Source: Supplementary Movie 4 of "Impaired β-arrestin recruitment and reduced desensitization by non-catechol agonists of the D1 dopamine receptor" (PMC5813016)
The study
The authors screen for D1 receptor (D1R) agonists that lack the catechol group found in dopamine, and compare catechol and non-catechol agonists in receptor signalling, β-arrestin recruitment and desensitization, using cell assays, receptor modelling and animal tests.

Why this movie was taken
It is one of a set of live-cell time lapses, each with a different addition (vehicle, dopamine, the catechol agonist SKF-81297, or the non-catechol agonist PF-6142). This one is PF-6142 (10 µM in the movie description; 1 µM in the main text). Human U2OS cells stably express human D1R and β-arrestin2-GFP (green). Imaging is by TIRF microscopy (100× objective, 488 nm laser), which shows fluorescence only at or close to the plasma membrane against the glass. Single panel. The description says the film covers the time before and 10 min after addition; the printed clock runs from 00:00 to 03:58, probably min:s. The moment of addition is not marked, and there is no scale bar.

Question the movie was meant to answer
Does the amount or distribution of β-arrestin-GFP at the plasma membrane change after PF-6142 is added, and if so, how?

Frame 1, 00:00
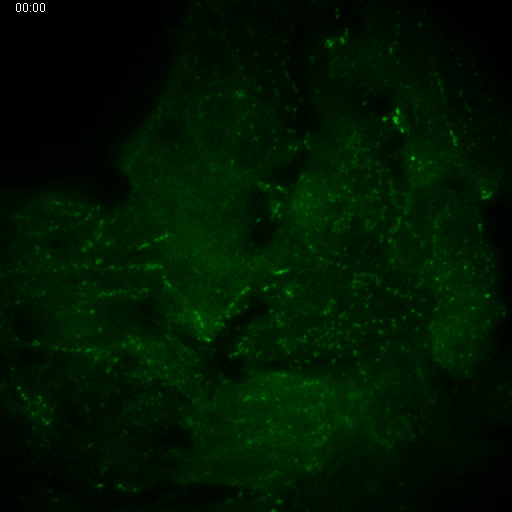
These U2OS cells are at or near their resting state, with most β-arrestin2-GFP spread diffusely and a minority already gathered into small clusters at the basal membrane. D1R is a Gs-coupled receptor that raises cAMP when an agonist binds. GRK kinases then phosphorylate the active receptor, a step that dopamine-driven arrestin binding to D1R needs (PMC10095280), and β-arrestin2 moves from the cytosol onto it, blocking further G-protein coupling. Arrestin also binds clathrin and AP2, so arrestin-bound receptors tend to collect in coated pits and be internalized.

TIRF excites only GFP near the glass, so recruitment should appear as more or brighter membrane puncta. The experiment asks whether PF-6142, which activates D1R without a catechol, also triggers this step.

Several closely packed cells, differing in haze and so probably in expression or adhesion, carry scattered dots, and some dots line up in rows along cell borders or across the cell bases. The dots are probably clathrin-coated structures holding some arrestin through basal receptor activity or overexpression; the rows may follow adhesions or actin bundles, but neither is labelled. Receptor is not labelled either, and nothing yet marks an addition, so this frame serves as a provisional baseline: later recruitment must exceed these existing clusters.

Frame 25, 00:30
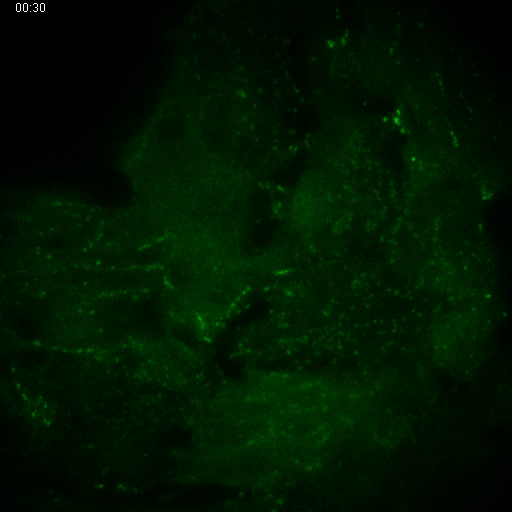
Β-arrestin2 has not been recruited to the membrane in these 30 s: the cells show no rise in the number or brightness of clusters, and the diffuse pool stays about the same. No addition has been marked, so this is most simply untreated baseline, and it shows how much the clusters vary without a drug.

The existing clusters differ in stability. Rows along cell borders and across the left-hand cell keep their places, which fits long-lived clathrin plaques, perhaps held at adhesions, better than pits that bud off within a minute or so. U2OS cells on uncoated dishes do carry abundant long-lived flat clathrin lattices (PMC10225744). Many isolated dots in the cell interiors shift or fade, as expected if single pits form and leave or arrestin exchanges on them.

The clusters weaken in every cell by 00:30; those across the left-hand cell and the V-shaped border lose about a fifth of their light. Because the loss is shared and the diffuse pool holds, focus drift explains it better than arrestin leaving the membrane.

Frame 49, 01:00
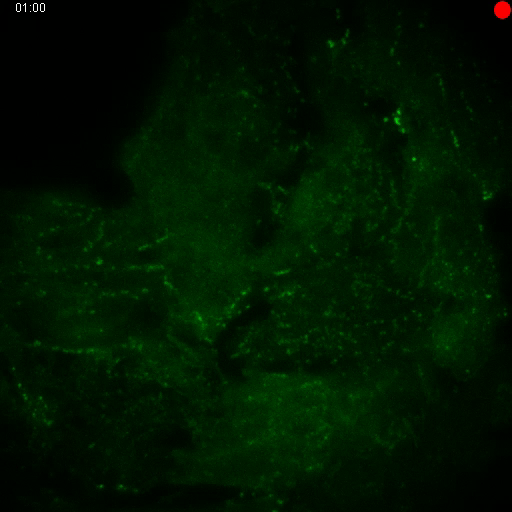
Β-arrestin2 still shows no recruitment to the membrane as a round marker first appears at 01:00. It most likely signals PF-6142 addition, since the vehicle, dopamine and SKF-81297 movies carry the same marker at the same time. The first minute is therefore untreated baseline, and the lack of response says nothing yet about the agonist.

Clusters blur until about 00:45 and sharpen by 00:50 across all cells at once. A focus shift explains this better than arrestin leaving and returning, and it also supports reading the earlier dimming as optical.

The rows across the left-hand cell and along the V-shaped border have now held their places for a minute, which strengthens the case for long-lived clathrin plaques. After the refocus the left-hand cell regains most of its starting cluster signal, but the central cell beside the V stays about a quarter below its own. That cell may already be losing arrestin from its coated structures, or part of its base may be rising, before any drug is added. Agonist-driven recruitment should now exceed this turnover, as dots that brighten or multiply and stay.

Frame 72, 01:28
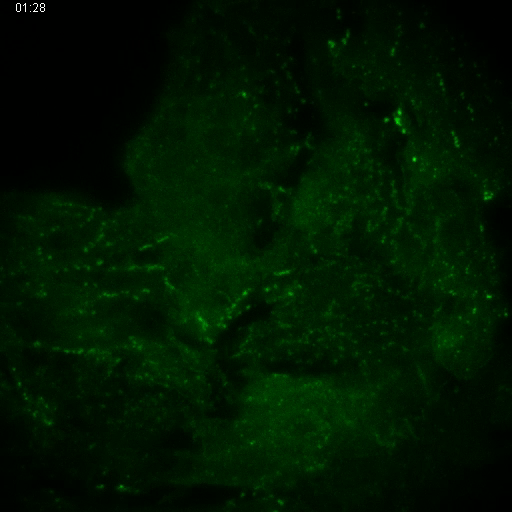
Β-arrestin2 shows at most a small gain while PF-6142 is probably reaching the cells. The presumed addition marker lasts until about 01:20. Clusters then become crisper between about 01:22 and 01:28, together in several cells, raising the clustered signal by about a quarter over 01:00. The brightening sits mostly on existing sites without a wave of new dots, and its shared, abrupt onset makes better focus a likely contributor. The companion movies show that a strong response can already be visible at this time: clustered arrestin has more than doubled with dopamine and risen about fourfold with SKF-81297, so the PF-6142 response is already weak by comparison.

The clearest change in shape is at the central gap. The lower hazy cell's margin facing it begins to dim shortly before 01:00, then loses about 40% of its local signal by 01:15, as if that membrane is retracting or lifting from the glass. The gap's lower end begins to narrow as a neighbour appears to fill in. The early start argues against PF-6142 as the trigger; ordinary edge motility fits, and liquid addition could have hastened it. The plaque-like rows nearby stay in place.

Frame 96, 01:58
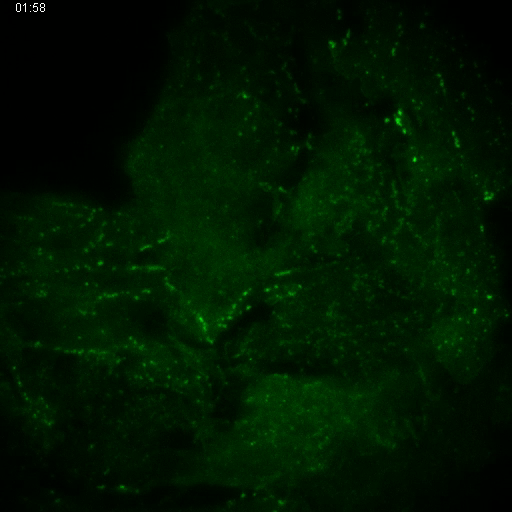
Β-arrestin2 gathers modestly in some cells about a minute after the presumed start of PF-6142 addition, without broad recruitment. The left-hand cell's rows brighten at fixed sites, and dots below the V-shaped border stand out more; the left-hand cell's clustered signal is about 50% above 01:00 and also above its 00:00 level. The far right-hand cells gain too, while the central cell beside the V goes the other way and loses about 30%. Focus probably contributes, but a uniform focus change would not drive neighbours in opposite directions, so a little added arrestin on existing clathrin structures is possible. The diffuse GFP pool does not fall.

This response is small. At the same clock time clustered arrestin has risen nearly fourfold with dopamine and more than tenfold with SKF-81297 in the companion movies. Without receptor label or cAMP, the movie cannot show whether D1R is already signalling through Gs.

The cells keep remodelling their contacts: the lower end of the central gap narrows further, and the small dark gap above the V only begins to fill, probably as thin edges spread onto the glass. The neighbouring plaque-like rows hold, so the basal membrane there stays attached.

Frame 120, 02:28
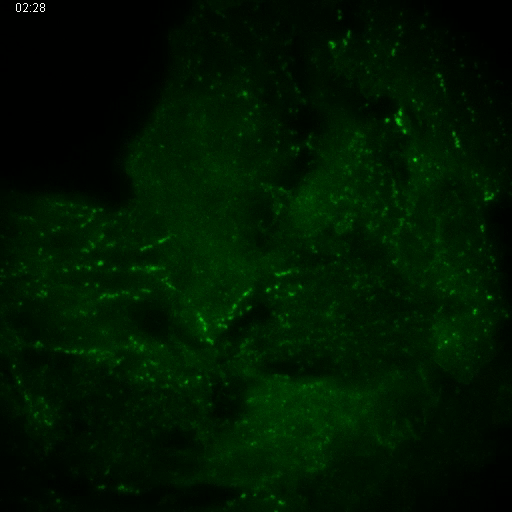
Β-arrestin2 shows no further recruitment roughly 90 s after the presumed start of PF-6142 addition, and the cells now diverge more clearly. The left-hand cell keeps the modest extra brightness in its rows, whereas the central cell beside the V has lost another two fifths of its clustered signal since 01:58, with fewer dots left. The diffuse pool neither drains nor bleaches visibly and the neighbours hold, so bleaching or general defocus does not explain that loss. It could mean pits leaving faster than new ones form, arrestin coming off them, or that cell's base rising slightly from the glass; since the loss began before the presumed addition, it cannot be credited to PF-6142.

The rows along the V-shaped border and across the left-hand cell keep their places while individual dots within them vary in brightness. This fits arrestin exchanging on stable clathrin structures, probably plaques. PF-6142-bound D1R may be engaging Gs without holding much arrestin, perhaps because GRK phosphorylation or the receptor's arrestin-binding shape is limited; dopamine has already raised clustered arrestin more than fivefold by this time in its own movie.

Beneath the V, the narrow dark cleft partly fills, probably as a thin cell margin settles onto the glass, continuing the earlier edge motility.

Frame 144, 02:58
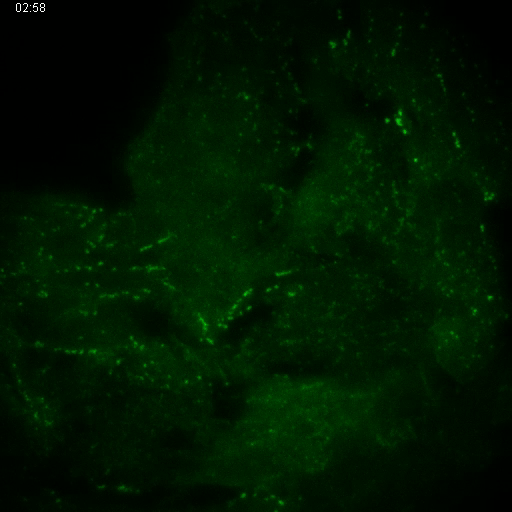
Β-arrestin2 shows no further recruitment to the membrane, now almost two minutes after the presumed start of PF-6142 addition. The cells gain no lasting wave of clusters; many interior dots in the far right-hand and lower hazy cells look slightly fainter, the central cell stays depleted, and the brightest rows hold their places. The latest dimming is only a few per cent overall and could reflect focus or normal exchange, so it does not show arrestin leaving D1R. By this time clustered arrestin has risen about sevenfold with dopamine and sixteenfold with SKF-81297 in the companion movies, so slow mixing is a less comfortable explanation here. A ligand-bound receptor that recruits little arrestin is favoured, although D1R activation itself remains unmeasured.

The cell margins keep moving. Below the V-shaped border, faint streaks and diffuse GFP stay clear, probably as a thin, ruffled or fibre-bearing edge lies close to the glass. The dark cleft beside the V's right arm remains open, so the earlier filling was not a steady closure. The adjacent plaque-like rows stay put, suggesting local edge motility rather than general detachment.

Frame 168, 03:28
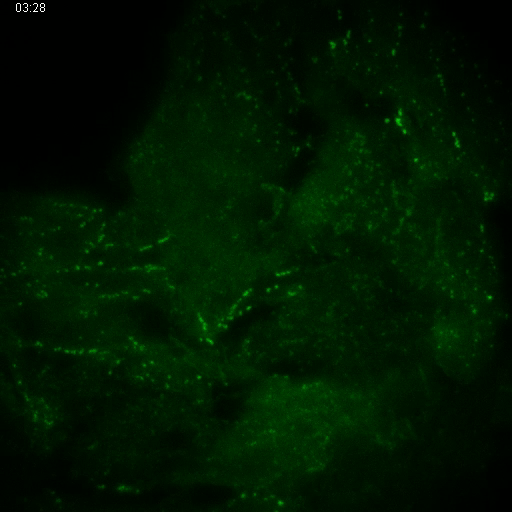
Β-arrestin2 shows no further recruitment to the membrane about two and a half minutes after the presumed start of PF-6142 addition. The cells gain no lasting crop of clusters, and their diffuse GFP does not drain into puncta. Small interior dots change in both directions: the brightest dots in the rounded patch at the right-hand margin dim but remain visible, while other dots there come up. The central cell beside the V keeps few, faint dots. This looks like basal coated-pit turnover and arrestin exchange, without a shift toward arrestin-bound receptor.

The rows along the V-shaped border and across the left-hand cell persist, so the membrane remains in the evanescent field and a focal loss is unlikely to be hiding a large response. The cleft beside the V also stays open, while the small dark gap above the V has now largely filled.

Weak arrestin engagement by PF-6142-bound D1R remains the favoured reading. The companion movies support it: vehicle shows no lasting rise in clustered arrestin, while dopamine and SKF-81297 produce many bright puncta in the same type of cell under the same scheme. Evidence that D1R is active in these cells is still missing.

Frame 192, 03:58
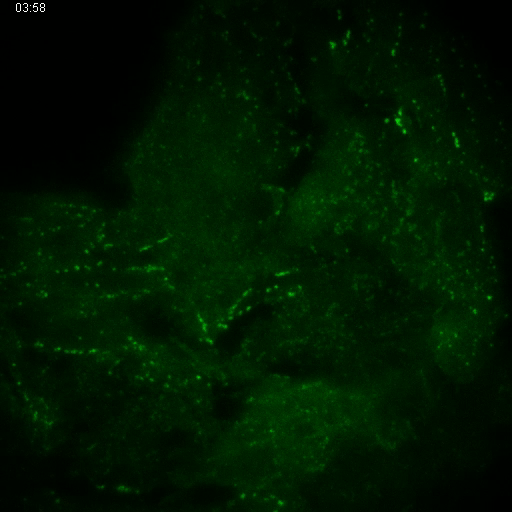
Β-arrestin2 remains without broad recruitment as the movie ends, about three minutes after the presumed PF-6142 addition. Dots sharpen in several cells over this interval, for example in the upper-left and lower hazy cells and the rounded patch at the right-hand margin, raising the clustered signal by roughly a tenth. Because many cells change together, slight refocusing is a likely cause; pit turnover and arrestin exchange can add to it. The diffuse pool does not drain into clusters, and the central cell beside the V stays sparse. The rows across the left-hand cell and along the V-shaped border persist to the end, supporting stable clathrin plaques.

The cleft beside the V widens toward its tip while the streaks below it fade slightly, probably because a thin margin lifts or retracts.

PF-6142-bound D1R probably engages arrestin weakly, which in principle would limit desensitization, but Gs signalling is not measured here. My elapsed times assume a min:s clock, which sits poorly with the stated 10 min. The comparison does not depend on that: with the same clock and marker, clustered arrestin ends about sixfold up with dopamine and almost eighteenfold up with SKF-81297, against 1.4-fold here and no gain with vehicle.

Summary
D1R normally raises cAMP through Gs. Once active, it can be phosphorylated by GRKs and bind β-arrestin2, which blocks further G-protein coupling and links the receptor to clathrin. Recruited β-arrestin2-GFP would appear here as more or brighter clusters at the basal membrane.

At 00:00 these U2OS cells already carry diffuse arrestin and clusters, probably on clathrin-coated structures. Before 01:00, all clusters blur until about 00:45 and sharpen by 00:50 with focus, while rows across the left-hand cell and along the V-shaped border stay put. The marker visible from 01:00 until about 01:20 probably signals PF-6142 addition; the vehicle, dopamine and SKF-81297 movies carry the same one.

Afterwards, the cells show no widespread gathering of arrestin. Clusters brighten modestly between about 01:20 and 02:00, mainly at existing sites, most clearly in the left-hand cell, and the rows persist to 03:58. The central cell beside the V steadily loses dots, to roughly a third of its 01:00 clustered signal. Cell margins keep remodelling; the small gap above the V fills gradually, largely by 03:28.

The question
The movie largely answers no: PF-6142 causes at most a small gain of β-arrestin2 at the membrane. Clustered signal is about 1.4 times its 01:00 level at 01:58 and again at 03:58, but only about 1.2 times the sharper 00:00 frame, so part of the rise is probably focus. In the companion movies the same measure ends at about 0.9 times with vehicle, 6 times with dopamine and almost 18 times with SKF-81297, with both agonists visibly responding by 01:15. Each movie is one field, with different starting focus and expression, so these ratios show a large contrast rather than exact potencies.

This fits weak arrestin engagement by PF-6142-bound D1R, as reported for several non-catechol agonists that still raise cAMP (PMC8175458, which cites this same study). D1R activation is not shown here. The concentration is given inconsistently, and a min:s clock conflicts with the stated 10 min, though the same clock runs in all four movies. Replicates and per-cell quantification are still needed.

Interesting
1. Arrestin stays in rows throughout, even before the presumed addition. The cells may hold it on long-lived clathrin plaques near adhesions or actin bundles, through basal D1R activity or overexpression; U2OS cells do form abundant flat clathrin lattices (PMC10225744). Persistence is certain; identity is moderately likely. Label clathrin and paxillin, measure exchange by FRAP, and compare cells lacking D1R or given an inverse agonist.

2. Neighbouring cells diverge: the central cell loses dots, beginning before 01:00, while the left-hand cell's clusters rise about 50% above both 00:00 and 01:00 levels. A uniform focus change cannot do both. They could differ in receptor level, pit turnover or adhesion, and the left-hand cell may show a weak arrestin response. The divergence is clear; its cause is a guess. Track dots per cell under focus lock, with labelled receptor and clathrin.

3. The lower hazy cell's margin facing the central gap withdraws from the glass, mostly between 01:00 and 01:15, and a dark space remains there to 03:58. It starts to dim shortly before the marker, so ordinary motility, perhaps hastened by fluid addition, is likelier than a cAMP/PKA effect; margins in the vehicle movie also remodel. The retreat is clear; its cause is a guess. Compare vehicle, forskolin, and PF-6142 with a D1R antagonist, using a membrane marker.

